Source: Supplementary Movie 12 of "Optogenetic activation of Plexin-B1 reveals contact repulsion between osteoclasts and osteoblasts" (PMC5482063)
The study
The authors ask how the receptor Plexin-B1 affects osteoblast movement. Its ligand, Semaphorin 4D, is carried by osteoclasts. They built optoPlexin, a light-controlled version: the plant photoreceptor Cry2, a fluorescent protein and the intracellular part of Plexin-B1. Blue light makes it cluster and bind a membrane anchor, CIB-CAAX.

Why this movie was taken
It is a local-stimulation experiment in mouse MC3T3-E1 osteoblastic cells expressing optoPlexin and CIB-CAAX. Blue light (440 nm) is repeatedly aimed at a small region in a protrusion, and this region may be repositioned during recording. Left: transmitted-light (DIC) image. Right: the same field in fluorescence, probably TIRF of mCherry-optoPlexin near the coverslip, in false colour from 1.0 (black/purple, low) to 8.0 (red, high); the channel is not labelled. The clock runs from -05:00 to 25:00, probably min:s, with light presumably starting at 00:00; 91 frames suggest about 20 s per frame. Scale bar probably 10 µm, as in the related figures.

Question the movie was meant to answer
Does sustained local activation of optoPlexin affect the shape and movement of the cell, and if so how?

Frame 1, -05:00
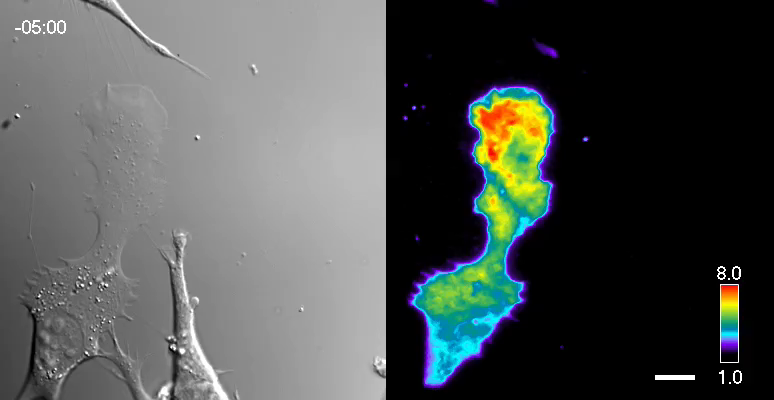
This osteoblast-like cell is polarised but not yet stimulated. Its nucleus and many refractile vesicles sit in the cell body, and a long, very thin protrusion extends through a narrowed neck to a broad, fan-shaped end, probably a lamellipodium. In such protrusions, Rac-driven actin assembly generally pushes the edge forward, integrin adhesions hold it, and RhoA-driven myosin pulls inward. The smooth, concave edges along the neck and cell body suggest tension between anchored points, and the fine spikes around the body are probably filopodia or retraction fibres.

Plexin-B1 can shift this balance: in other work, Sema4D binding activates RhoA through PDZ-RhoGEF and LARG, while the receptor's GAP domain acts on Ras-family GTPases. OptoPlexin bypasses the ligand, so light in one region can test whether local receptor signalling is enough to reshape or redirect the cell.

Five minutes before the presumed start of light, optoPlexin is already present throughout the visible footprint, strongest in the outer protrusion and weaker at its thin rim and toward the nucleus. If this is TIRF, that pattern probably reflects how closely the cytoplasm lies against the coverslip, so it is a baseline and not evidence of activation. The neighbouring cells show little signal, so they probably express little or none. Whether the protrusion is advancing cannot be judged from one frame.

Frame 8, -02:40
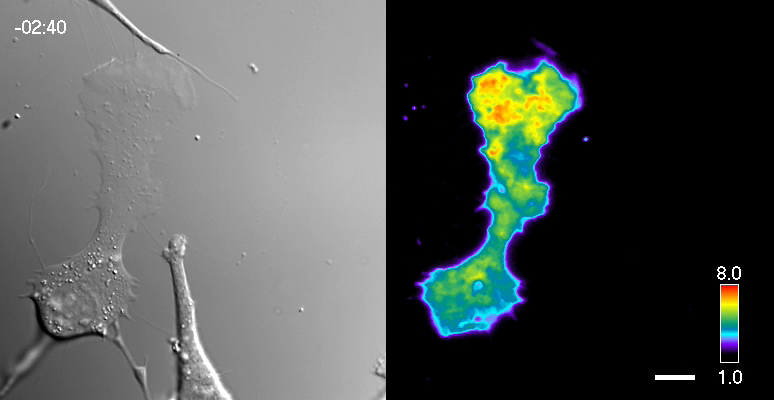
The unstimulated cell is migrating toward its broad protrusion, with the front pushing and the rear letting go. The front advances roughly 6 µm in 140 s if the bar is 10 µm, a pace consistent with Rac- and Arp2/3-driven actin assembly. It first moves as one smooth arc, then divides into two lobes around a lagging middle. The lobe nearer the neighbour's thin process spreads most and now lies close to it, so contact might be shaping the edge, but uneven protrusion would look similar.

At the back, the cell body's footprint shortens abruptly between about -04:20 and -03:40, then slowly. The nucleus shifts forward and thin tails trail behind, suggesting that rear adhesions gave way under tension, probably from myosin.

OptoPlexin signal falls from its peak at the front as the lobes widen. Thinning, membrane height or bleaching could explain this; recruitment by light need not. Later changes must therefore be judged against a cell already moving.

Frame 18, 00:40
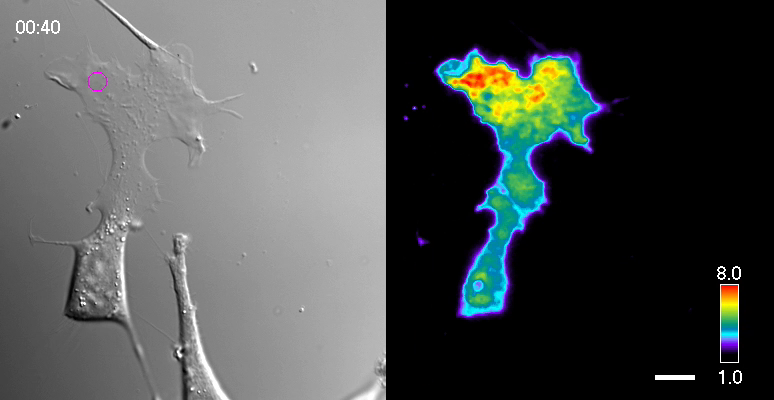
The cell's rear collapses forward before any light arrives, so that step belongs to its own migration. One trailing tail lets go first, recoiling from about -02:20 and reduced to a stub by -01:40. Between about -01:00 and 00:00 the cell-body footprint then narrows from over 20 µm to about 13 µm. The body is left taut with a straight back edge, as if lateral adhesions gave way under myosin tension. The front meanwhile broadens into a fan, with its lobe reaching the neighbour's process and still spreading sideways, so contact has not stopped it.

The target ring appears at 00:00 in the opposite lobe. By 00:40 optoPlexin at that spot is higher than at any time before, reversing the earlier decline and consistent with Cry2 binding CIB-CAAX at the membrane. The other lobe brightens a little too, so spreading of activated protein, stray light or closer membrane contact might contribute.

The lit lobe has not retracted: its outer tip advances another 3-4 µm after 00:00 and folds up, probably as a ruffle. That tip had already gained a similar distance in the minute before the target appeared, so the extension continues an earlier push and need not be a response to light. Any RhoA-driven contraction is not yet evident here.

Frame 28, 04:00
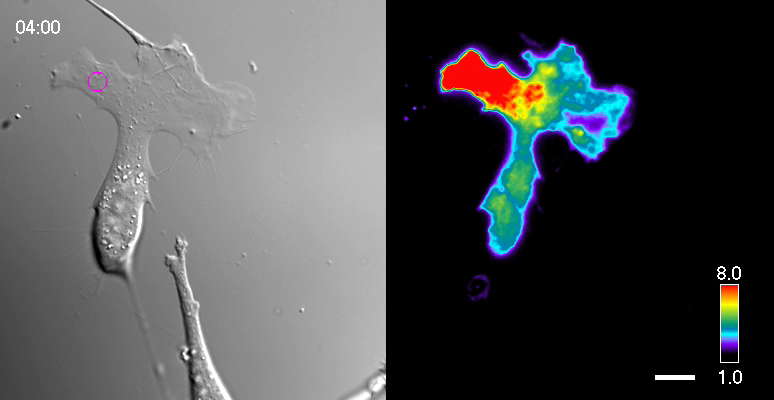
OptoPlexin is now strongly concentrated on the lit side. From the target its signal spreads outward through the whole lobe, reaching the top of the display range by about 02:20, then continues to build toward the middle of the front. The opposite lobe dims meanwhile, which argues against widespread activation by stray light. It fits the lit membrane capturing optoPlexin from a shared cytoplasmic pool, although the darkest patch there may be membrane lifted off or a newly spread, thin lamella.

Behaviour begins to follow this asymmetry. The lit lobe's tip stalls near its 00:40 position without collapsing, while the far flank ruffles and spreads several micrometres. Local Plexin-B1 signalling might be restraining protrusion through RhoA, but that flank was already spreading.

The cell body is drawn about 12 µm forward, shedding its side tail and leaving a small membrane remnant behind. Because this retraction started before illumination, it cannot be credited to light.

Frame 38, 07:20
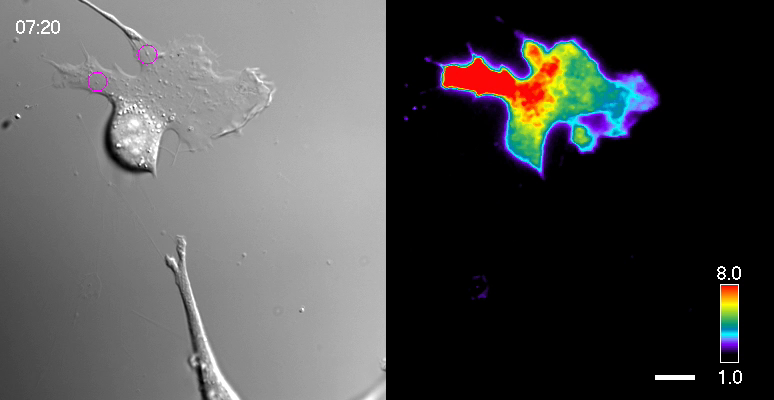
The cell's leading activity shifts to the unlit flank, while the illuminated lobe starts to lose ground. The far flank advances roughly 5-7 µm and ruffles strongly, with only weak optoPlexin signal at its outer edge. The lit lobe keeps its tip in place but narrows, losing about a third of its footprint and leaving spiky projections that are probably retraction fibres, still anchored as the edges draw in. This is the first visible sign compatible with local Plexin-B1 signalling through RhoA and myosin, though the existing bias toward the far flank remains an alternative.

OptoPlexin also rises in the middle of the front before the second target appears there at 07:20, so activated protein probably diffuses out of the lit lobe. Thicker cytoplasm carried in by the advancing body could add to this. The projection chosen as the second target had roughly doubled its signal before that ring appeared, so its brightness at 07:20 cannot be credited to the new light, and its response cannot be judged yet.

The rear advances about 20 µm in steps, the long tail disappears, and the body rounds up behind the front. Adhesion loss under tension is the likely cause; whether the light helped is unresolved.

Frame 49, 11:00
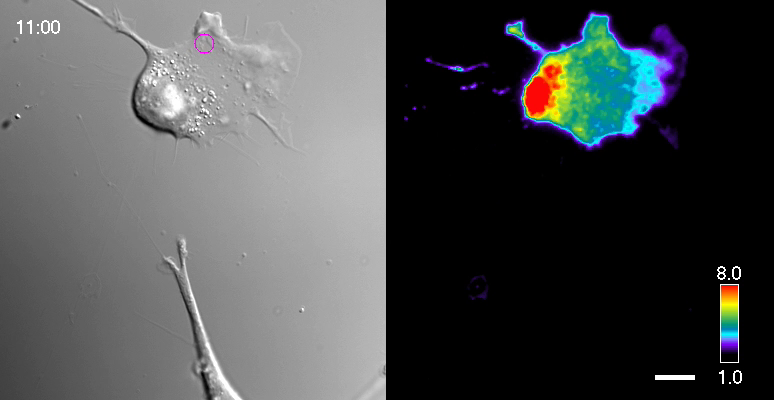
The lobe that was lit first gives way, and this former leading edge becomes the cell's rear. Its optoPlexin-rich stalk thins and its tip withdraws only about 5 µm by 10:40, then recoils about 15 µm within the next 20 s, leaving labelled membrane strands behind. Slow thinning followed by a snap suggests that tension built until adhesions failed, as expected from RhoA-driven myosin contraction. The targets had moved away by 09:00, but Cry2–CIB pairs generally take minutes to separate, so signalling could have persisted. A similar rear collapse occurred before illumination, so the mechanism remains inferred.

The coverslip contact of the second lit projection shrinks to a thin tether ending in a bulb beside the neighbour's process, probably still anchored there. The old rear spike retracts, and the nucleus and vesicles move into the fan, reorienting the cell away from the first target.

At the third target, the edge first extends, then ruffles and narrows into a blunt projection with only moderate optoPlexin. The far flank's old tip makes almost no headway until about 10:40, when a thin, optoPlexin-poor lamella spreads beside the target, so local protrusion is not yet blocked.

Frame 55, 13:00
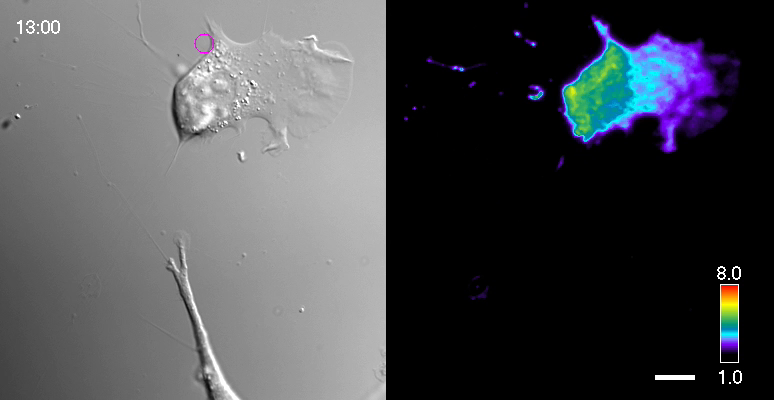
The cell commits to its new direction, with the unlit lamella leading and the optoPlexin-rich side pulling in as the rear. The lamella, where optoPlexin is weakest, advances roughly 14 µm in two minutes and ruffles at its corner, so actin-driven protrusion remains strong away from the targets.

The rear draws in slowly by about 5 µm to 12:40, then jumps another 4-5 µm by 13:00 and sheds a ring-like membrane remnant. The link to the neighbour fails in the same step. The neighbour's thick process had already been drawing back from the joint since about 11:00, stretching it into a thin, straight strand by 12:40. By 13:00 this strand has parted: the cell's end recoils into a raised bulb at its flank, the thick process has left the field, and only fine threads remain. The third, lit projection narrows to a spike at the same time, leaving its target at the cell margin. Such coordinated release suggests shared tension, probably from RhoA-driven myosin in the cell, although pull by the neighbour could add to it and losing one anchor could trigger the rest.

OptoPlexin's rear peak shrinks, then drops abruptly with the recoil. That is probably too fast for Cry2 to reset; membrane lifting or redistributing as adhesions fail fits better.

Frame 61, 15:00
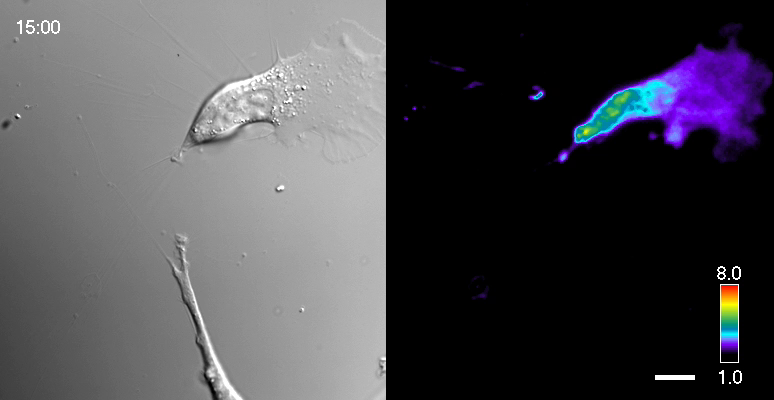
The cell is elongating into a front-to-rear axis: its rear narrows to a tail while the lamella keeps advancing. The nucleus-bearing rear footprint shrinks from about 20 µm wide to 7 µm. It tapers gradually at first, then its flank sweeps in fastest after 14:20, once the projection lit at 13:00 has thinned away. The rear tip scarcely moves, so one surviving adhesion probably holds it while myosin tension and forward pull stretch the body. Vesicles move forward behind a lamella that gains at least 8 µm and reaches the field edge.

No target ring appears after 13:00, so illumination has probably paused, yet polarity persists. Residual Plexin-B1 signalling could contribute, but an established front and rear can sustain themselves.

OptoPlexin fades across much of the body and inner lamella but stays high along the narrow rear, with a bright spot near the tail. Cry2–CIB dissociation could lower it, as could thinning or bleaching; thicker cytoplasm around the nucleus may explain the rear's brightness.

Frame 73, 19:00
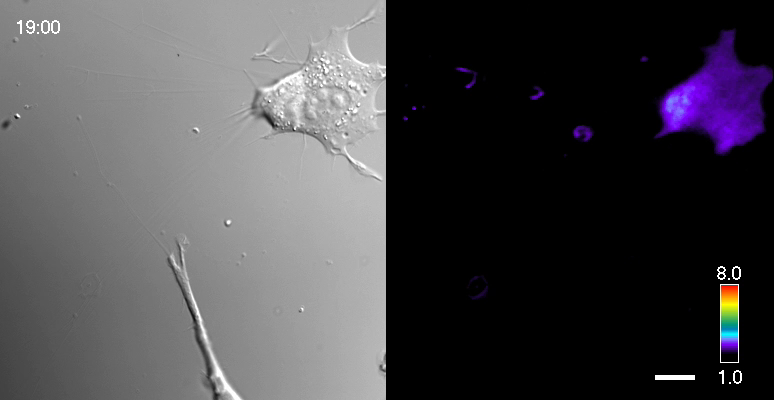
The cell's last rear anchorage fails, and the stretched body shortens toward its front. The tail thins and pinches with little retreat until 16:40, then pulls in about 16 µm by 17:20 before slowing again, leaving a ring of labelled membrane and fine retraction fibres. This supports the surviving adhesion inferred earlier: stored tension, probably from myosin, seems to be spent once it detaches. The nucleus and vesicles move forward into a compact body.

The broad lamella does not keep advancing. Its margin ruffles, then pulls into concave arcs between narrow projections, while a thin sheet briefly spreads from the upper flank and shrinks to branched processes. Losing rear tension may have weakened the cell's polarity, though the field edge hides part of the front.

OptoPlexin at the rear fades before and during the recoil, leaving only a weak rear bias. With no target visible, Cry2–CIB dissociation fits, but shape change contributes and a detached remnant also dims, so bleaching remains possible.

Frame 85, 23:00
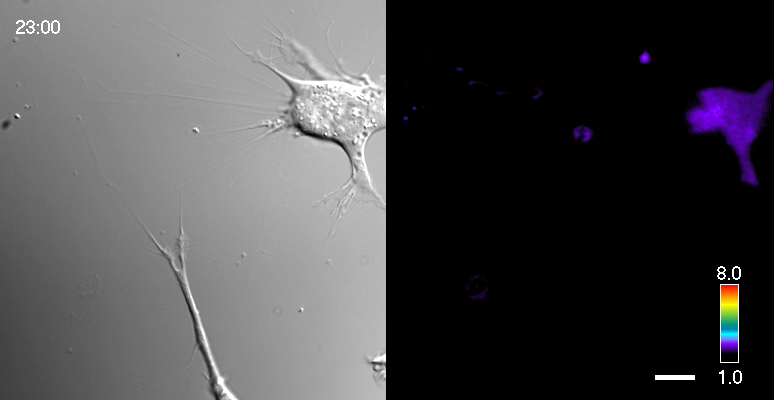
The cell keeps withdrawing from the formerly lit region, but it now spreads through separate arms rather than one broad lamella. A short rear spike holds until about 21:00 while the body narrows, then retreats about 7 µm, about half of that in the last 40 s. This is another delayed release, as expected if myosin tension works against a surviving adhesion.

On the upper flank, the labelled projection retracts by 20:20, then a ruffling sheet with finger-like extensions grows there. On the opposite side, a process gains optoPlexin signal, thickens and ends in a small branched fan, so actin assembly probably continues at both sites. The upper sheet adds little signal, while an isolated bright patch lies on its neighbouring process. Membrane raised between contacts would explain that if this is TIRF.

OptoPlexin's rear bias is nearly gone by 21:40, yet the rear continues forward afterwards. Late retraction therefore needs no visible optoPlexin gradient, although downstream RhoA activity could persist.

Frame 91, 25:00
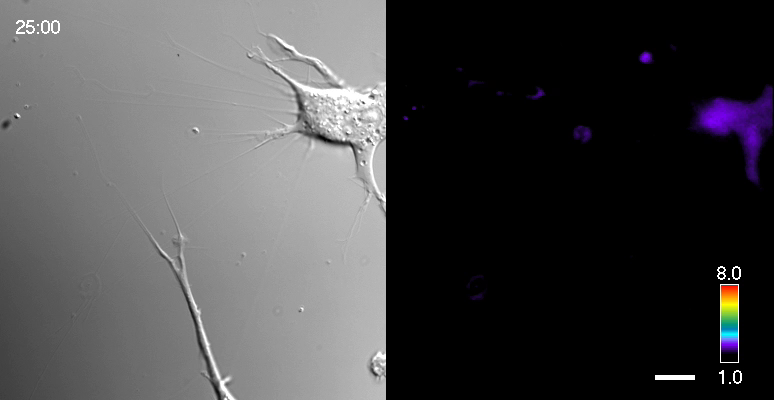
The cell stops spreading through its arms and rounds up slightly, so protrusion no longer outpaces contraction on the flanks. The upper ruffling sheet folds into two thick, branched processes by 25:00, and the opposite arm's small fan collapses to a fine fibre while its shaft thins. The rear creeps forward only about 2 µm, with no recoil, as retraction fibres still hold it.

The optoPlexin footprint narrows by about a sixth and blurs at its edges, while its level changes little and the rear is, if anything, marginally dimmer. With no target visible, lifted margins probably explain the smaller, softer footprint, and nothing suggests renewed recruitment. The patch at an upper process tip persists, consistent with membrane held there by an adhesion.

Overall, the lit lobe became the rear and the cell left the illuminated side, as expected if local Plexin-B1 signalling promotes contraction through RhoA while protrusion continues elsewhere. However, rear collapse and spreading of the opposite flank preceded light, so one cell cannot prove causation; signalling-dead optoPlexin or myosin inhibition would test it.

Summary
An osteoblast-like cell moves by pushing its front out with actin and pulling in its rear under tension, as adhesions hold and then fail. From -05:00 to 00:00 this cell was already migrating: its front widened into two lobes and its rear footprint collapsed. The target appeared in one lobe at 00:00, and optoPlexin built up there to the top of the display range by about 02:20, while the opposite lobe dimmed, consistent with membrane capture from a shared pool. The lit tip, already extending before light, pushed on and ruffled, then stalled by 04:00, narrowed by 07:20 and recoiled between 10:40 and 11:00. That side became the rear. An optoPlexin-poor lamella led the cell away until about 15:00. No target was visible after 13:00, yet the rear released again at 16:40-17:20. By 25:00 the broad lamella had given way to arms, and the cell had rounded slightly. RhoA-driven myosin contraction is the likely link between optoPlexin and retraction, but neither RhoA nor myosin was measured.

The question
The movie answers partly. Sustained local activation was followed by loss of the targeted protrusion and a change of direction: the lit lobe was the optoPlexin-rich front at 04:00 and had collapsed into the rear by 11:00, with the lamella advancing on the opposite side by 13:00. The response took minutes: stalling, then narrowing, then collapse. The third target's projection also extended before narrowing by 13:00. Causation is not settled, because rear collapse and spreading of the opposite flank began before light, the target moved, and this is one cell without a control. In companion Movie 11 another cell's lit lobe withdraws within about five minutes, while in Movie 13 a lit lobe gains signal but is still extended at 07:20; neither movie names its construct. Frames from 00:40 to 13:00 carry the evidence; -05:00 to 00:00 sets the caveat.

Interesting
First, the cell leaves optoPlexin-labelled rings and strands where its rear let go, some lasting to 25:00. Their presence is clear; their nature is not. They could be adhesion-bound membrane or migrasome-like structures that carry receptor to other cells; migrasomes form on retraction fibres and later detach (PMC5674152). Integrin and TSPAN4 markers, plus electron microscopy, would distinguish these.

Second, retraction outlasts the optoPlexin gradient, and by 19:00 the signal lies well below its pre-light level. I am confident of both. Cry2–CIB dissociation alone should return signal toward baseline, so bleaching, cell-shape change or receptor loss probably contributes. Persistent movement suggests self-sustaining polarity. A RhoA biosensor, a volume marker and bleaching controls would test this.

Third, the neighbour's process is joined to the cell by a tether at 11:00, draws back while the joint is stretched into a thin strand, and has left the field when the strand parts by 13:00. This suggests the contact carried tension, with both cells pulling; a repulsive signal is only a guess. Laser-cutting the tether and imaging cadherin and integrin would test it.

